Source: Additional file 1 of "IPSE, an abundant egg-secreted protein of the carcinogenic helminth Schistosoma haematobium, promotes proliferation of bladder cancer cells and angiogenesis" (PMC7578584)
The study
The authors study how eggs of the parasitic worm Schistosoma haematobium, and an egg-secreted protein called H03-H-IPSE, affect bladder lining cells and blood vessel (endothelial) cells, using egg-injected mouse bladders and cultured cell lines.

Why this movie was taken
It is the comparison without added IPSE for a movie of the same cells given H03-H-IPSE; it is presumably the medium-alone control, though the caption does not state the medium. Mouse 3B-11 endothelial cells were detached and seeded at 30,000 per well on growth factor-reduced Matrigel in a 96-well angiogenesis plate, a standard culture assay of angiogenic behaviour, and kept at 37 °C in 5% CO2 on the microscope. Single panel, bright field, 2.5x magnification, greyscale; no fluorescent marker or dye. The printed clock (bottom right) runs from 00:00:00 to 05:08:58 over 16 frames, about 20.6 min apart if evenly spaced. No scale bar.

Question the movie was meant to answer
How are the cells distributed on the gel without added IPSE, and does their arrangement change over about 5 h?

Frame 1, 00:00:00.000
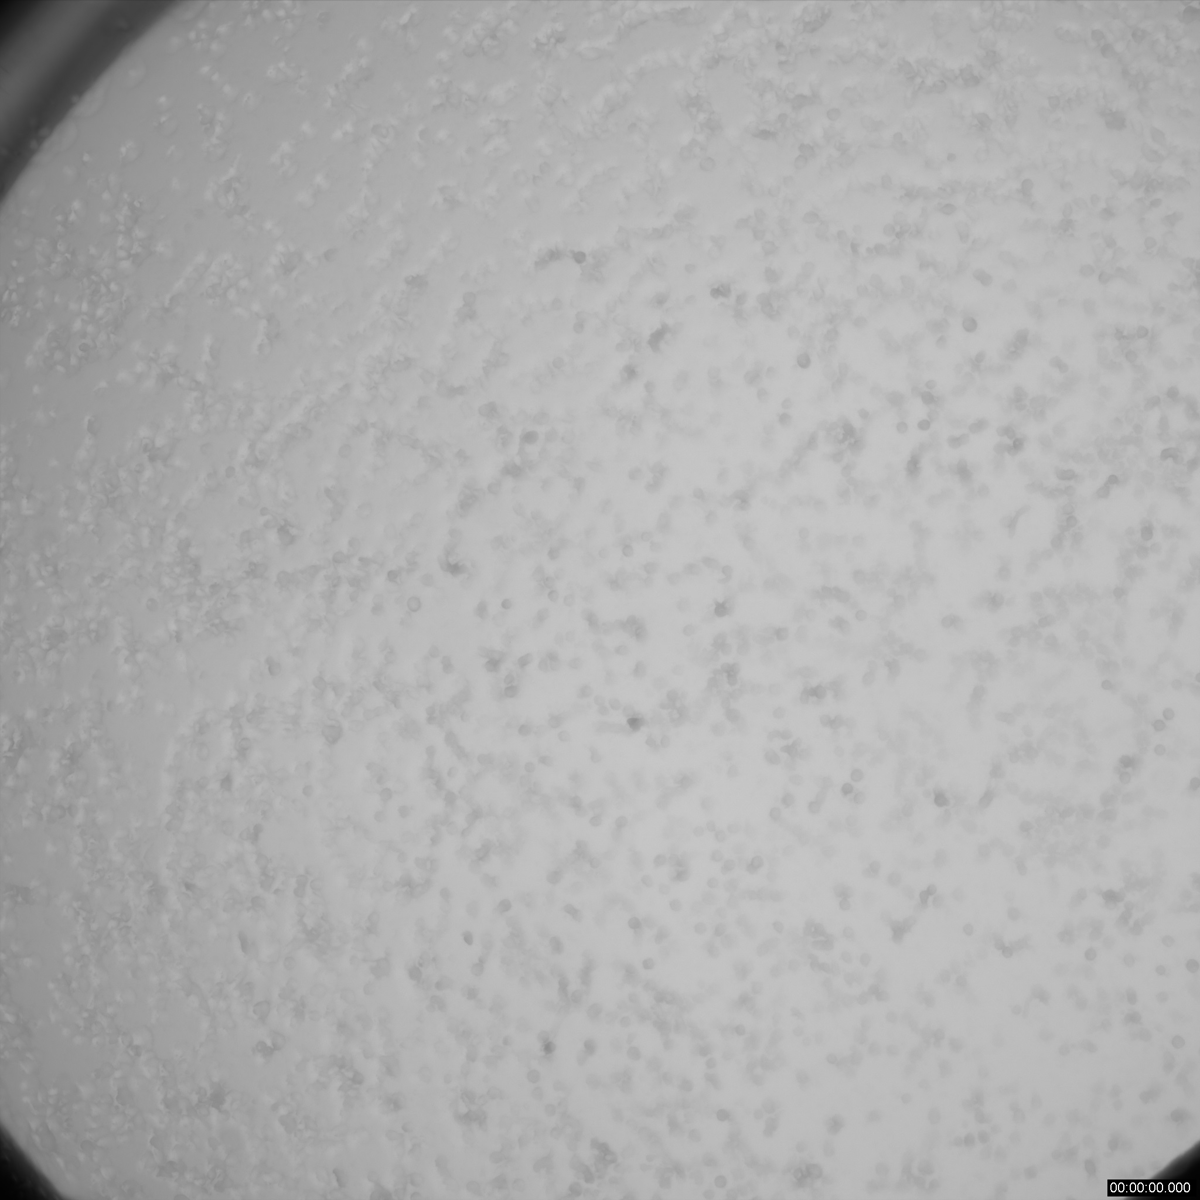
Mouse 3B-11 endothelial cells, the cell type that lines blood vessels, have been detached and seeded on growth factor-reduced Matrigel, a soft basement-membrane gel rich in laminin and collagen IV. In this assay, endothelial cells typically grip the matrix through integrins, extend protrusions and pull on the gel with actomyosin. Traction and cell-cell contact then draw them into cords around cell-poor gaps, usually within hours. This imitates the assembly step of angiogenesis and needs little or no proliferation. The well presumably holds medium alone, so it shows how far the cells organise without the schistosome egg protein IPSE, which might alter that behaviour.

At clock zero the cells are dispersed over the whole visible gel with no connected network. Many in the close-up are still compact and round, as expected of recently detached cells that have spread little. Others already sit in small clumps and short chains, and a few near the well wall look elongated. These could be early adhesion and alignment, or simply clumps left from detachment and uneven settling; one frame cannot distinguish them. The cells look bright near the wall and dark toward the centre, probably because focus and illumination differ across the well, so this should not be read as two cell states.

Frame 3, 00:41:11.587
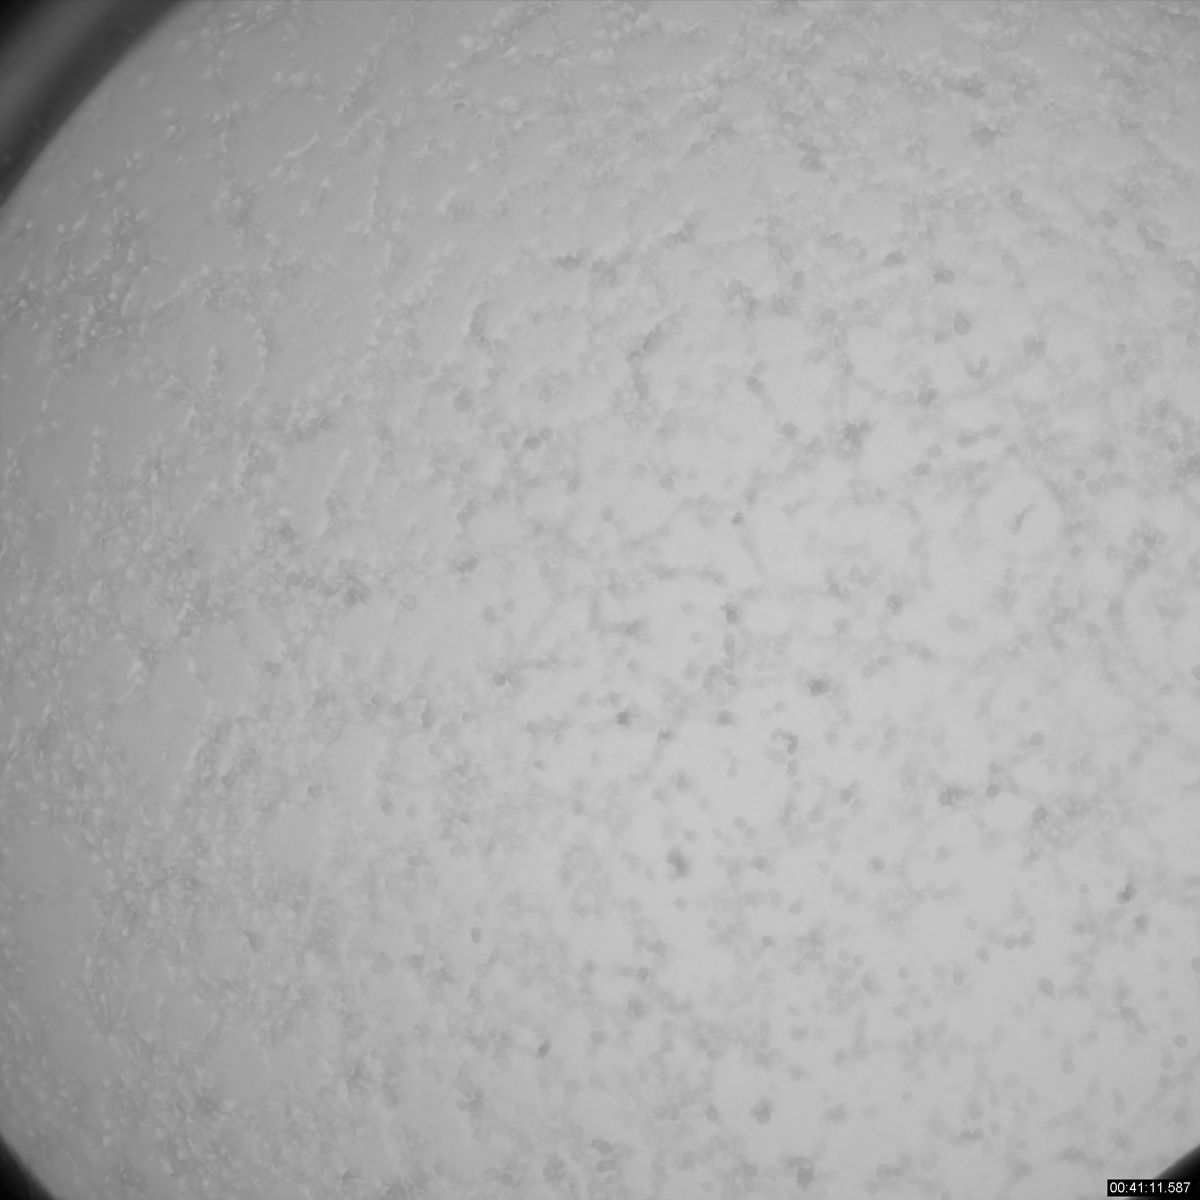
The endothelial cells are starting to organise: over 41 minutes they shift from a scattered layer toward short chains and arcs bordering cell-poor patches. In the middle of the well, several clumps present at the start stay within about a cell diameter of where they were while neighbouring cells line up or gather into tighter groups, and the spaces between them clear progressively. Near the wall, more cells look drawn out and joined end to end, and this outer part of the layer is already creeping inward, on average by a little under one cell diameter, while the middle barely moves.

The wall itself stays put and the middle barely moves, so this is not drift of the field. It fits cells that have gripped the Matrigel and are probably pulling on it and on each other, so strained matrix could guide neighbours into lines; the forces themselves are not visible. Division is too slow to explain so quick a rearrangement, and a small focus change could sharpen some gaps but would not realign cells.

Many central cells remain round and separate, so this is an early, incomplete pattern, arising without added IPSE.

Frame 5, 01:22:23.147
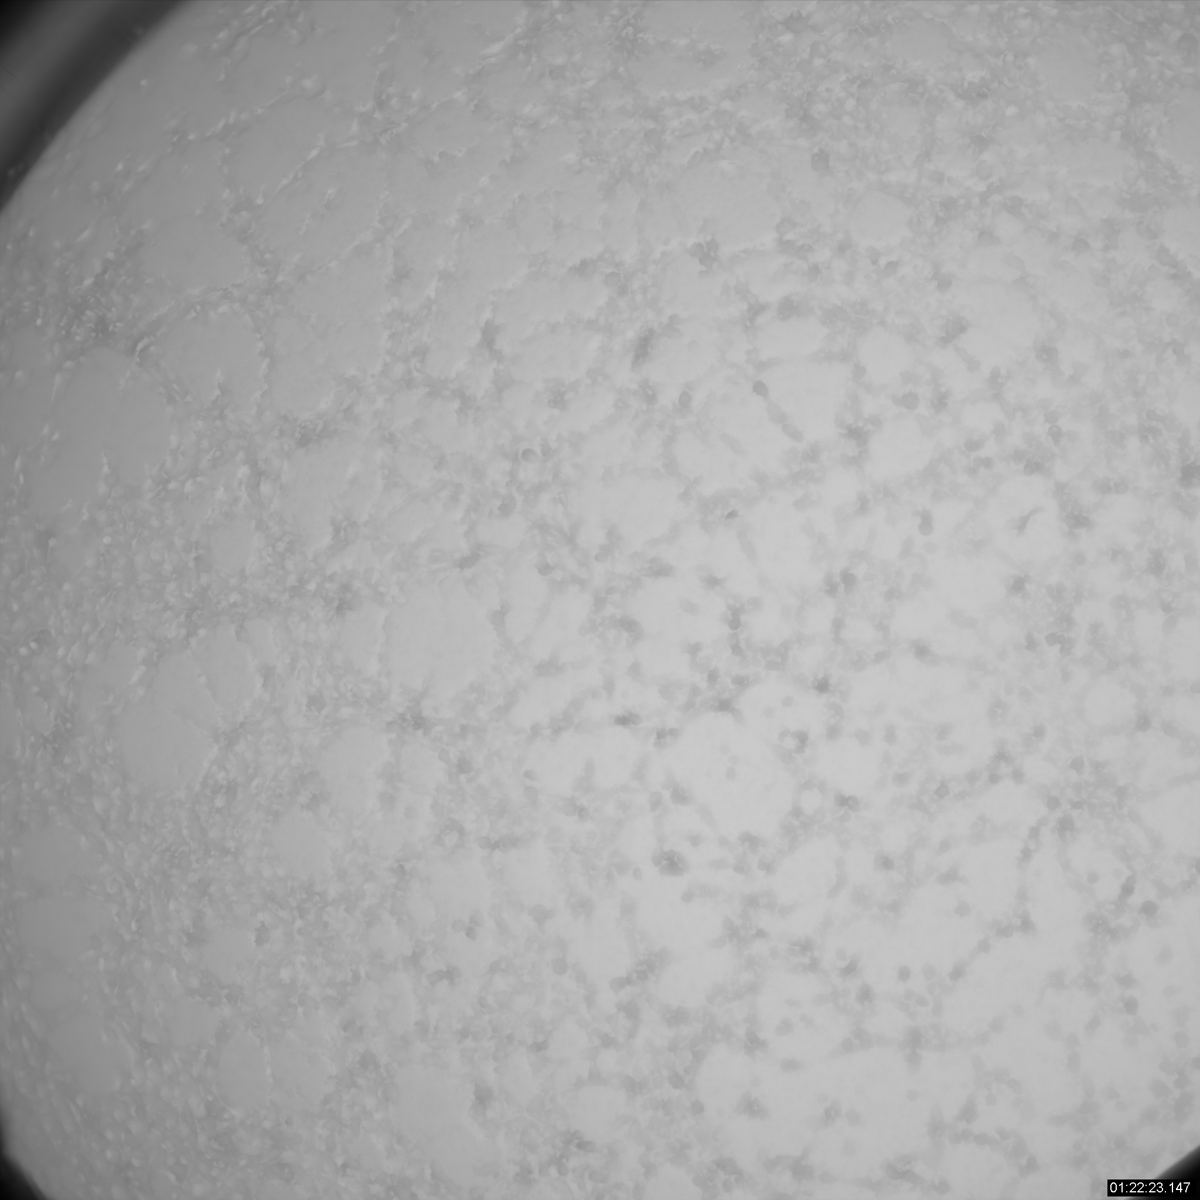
The endothelial cells are now joining their short chains into a network: over these 41 minutes, multicellular cords have linked across much of the well and enclose rounded, nearly cell-free gaps. In the centre, separate cells between two clumps have drawn into a continuous beaded strand, while several older clumps stay in place and become junctions. Gaps widen as cells collect along their borders, so displacement explains the clearing better than cell loss does.

The smooth, rounded gaps fit cords under tension, with cells probably reeling in neighbours through adhesions and shared matrix. Attraction by secreted factors could also gather cells, and bright field cannot separate the two.

Progress is uneven. Large gaps are clearest toward the wall, where cords still merge into broad, crowded bands, whereas central strands are thinner and some round cells remain stranded inside gaps. These are cords; nothing here shows a lumen. Without added IPSE, the cells can evidently start a network by themselves.

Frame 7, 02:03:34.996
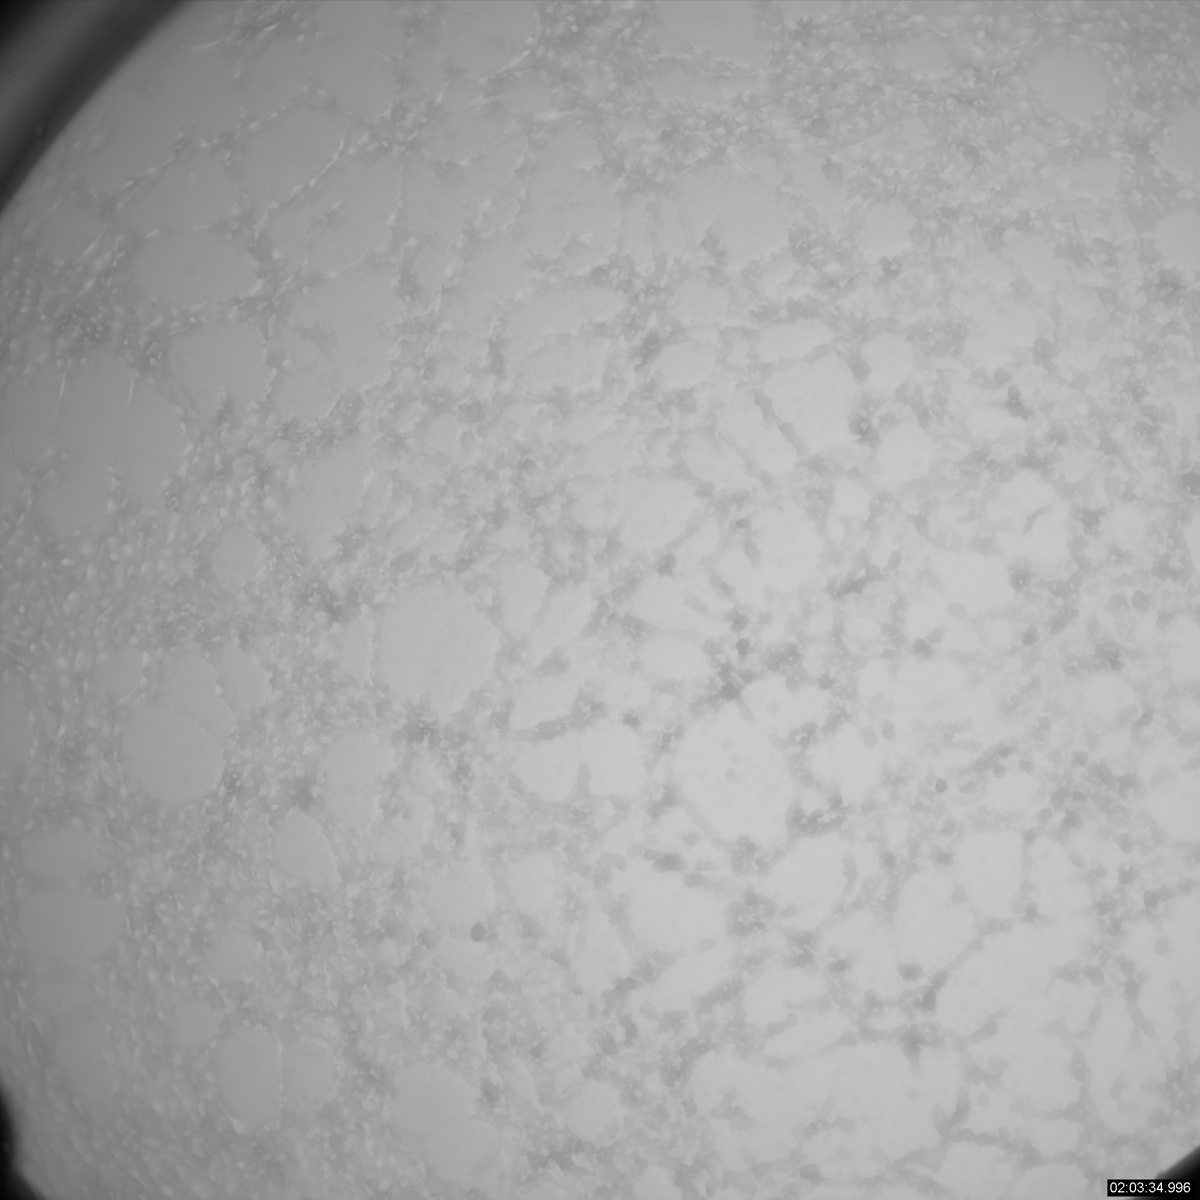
The endothelial cells are now consolidating their network: much of the rearrangement goes into tightening cords around gaps that already exist. In the centre, a beaded strand has become thinner and more continuous, with a thick cluster at one end, and a compact clump has stretched into a band joined to its neighbours. Cells that were scattered between two clearings have lined up as a narrow partition, so some new links still form.

Clumps drawing out and beads merging suggest that cells are elongating and making more contacts, probably through cadherin junctions coupled to contractile actin, while integrins anchor them to the gel. The rounder gap outlines strengthen the case for tension, though chemical attraction remains possible.

Near the wall, large gaps persist between broad, crowded bands, and some central regions are still patchy, so remodelling is incomplete. The outer part of the layer keeps moving toward the middle of the well as a sheet, by roughly half a cell diameter on average over these 41 minutes, while the well wall stays fixed. The cells are therefore probably hauling one another, and perhaps the gel surface, inward as well as tightening local cords.

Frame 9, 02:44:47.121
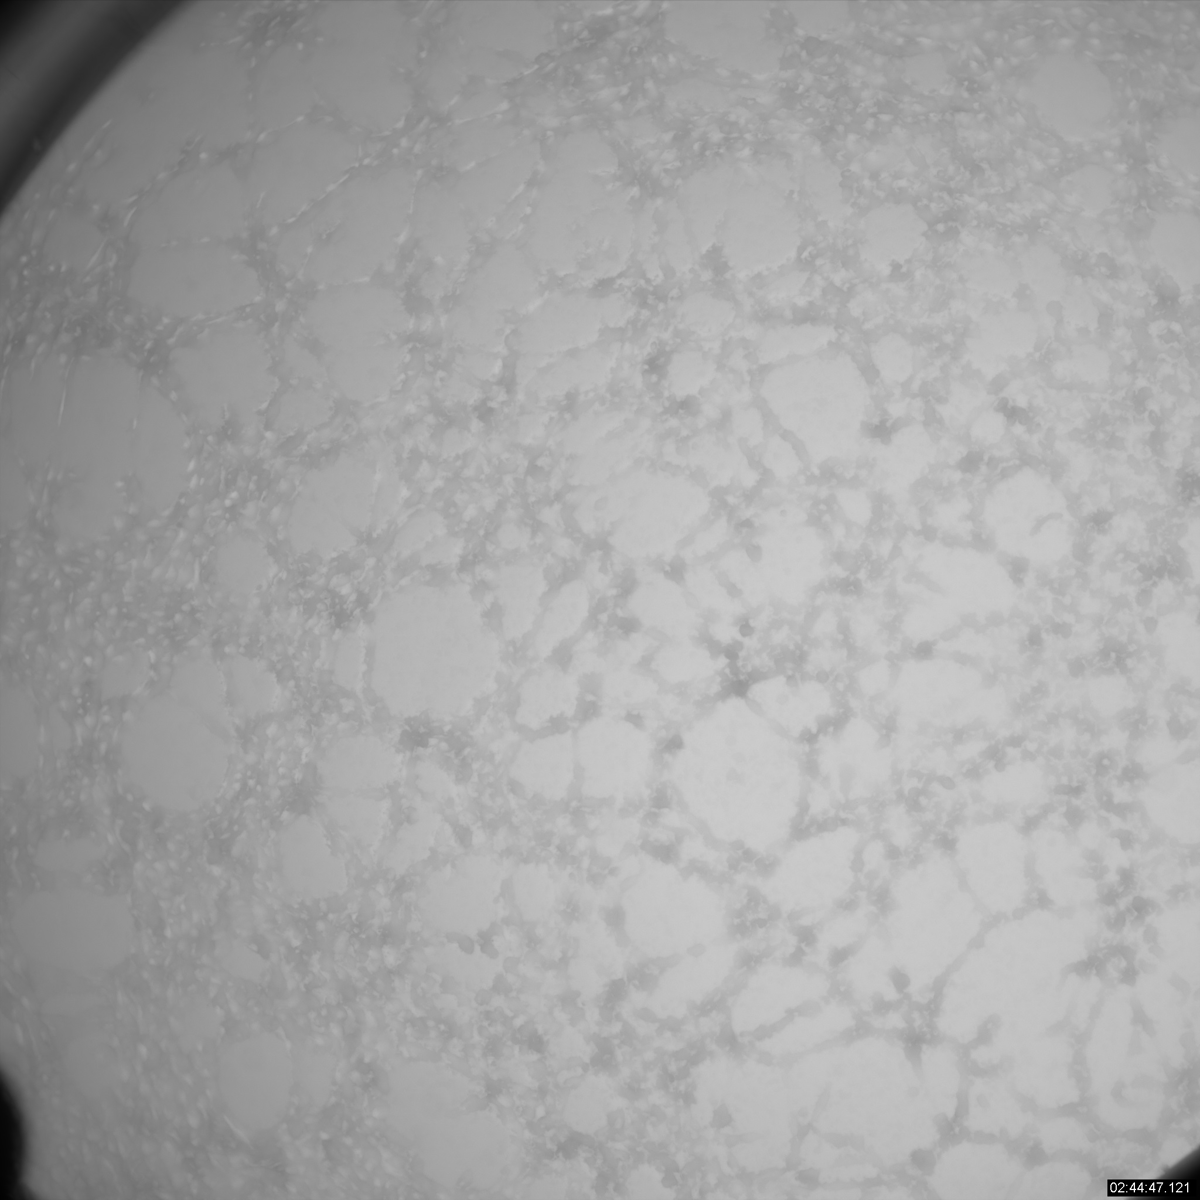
The endothelial cells have slowed from building new cords to refining the ones they have: most large gaps and junctions keep their places over these 41 minutes, while cells between them bunch up. The long cords bordering the biggest gaps persist as continuous strands, so these contacts are stable enough to last.

The change is concentrated where the layer was still crowded. Scattered cells beside one large gap have pulled together into a dense cluster. Several hazy patches have cleared into rounded gaps, including some in the thick bands, as cells gathered along their borders. Junctions thicken as neighbours join, consistent with contractile cells drawing material toward nodes, though bright field cannot show the force.

Some central groups are still loose, with round cells, and a fragment remains stranded inside one gap, so the mesh is incomplete. No established cord clearly breaks here: without added IPSE, this network is still maturing, with no sign of regression yet.

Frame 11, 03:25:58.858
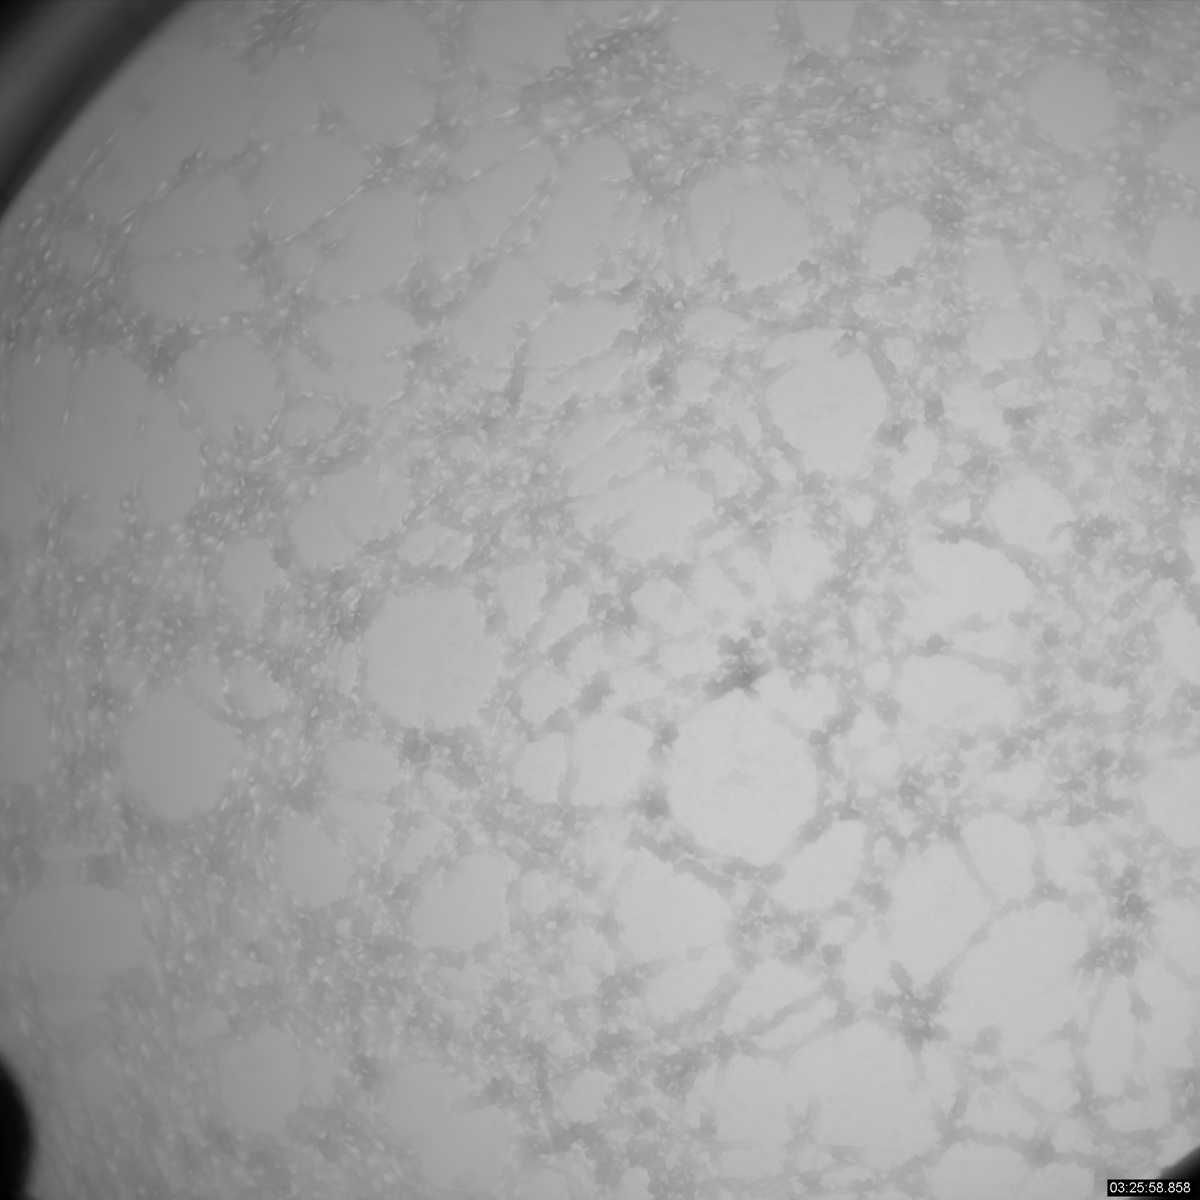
The endothelial cells are now coarsening their mesh: cells concentrate into fewer, denser nodes while some existing gaps widen. The large central gap gains about a third in area and becomes rounder, its opposite borders moving outward, which drift of the field cannot produce. Cells bunch along its rim, and the cluster at its edge becomes a dense, star-shaped aggregate. A second star-shaped node also thickens where several cords meet.

This fits cords shortening toward nodes, probably through actomyosin contraction passed along cell-cell junctions, with strained Matrigel helping to hold the shape. Migration along the cords could add cells to the nodes as well; this magnification cannot separate the two.

Another gap has expanded into a smaller neighbouring clearing, and the narrow partition between them is no longer distinct. The cells there probably retracted into the border, a local pruning rather than collapse, because most surrounding cords persist. Broad bands near the wall stay crowded but are not still: they continue to shift toward the middle of the well, so without added IPSE remodelling remains uneven but active.

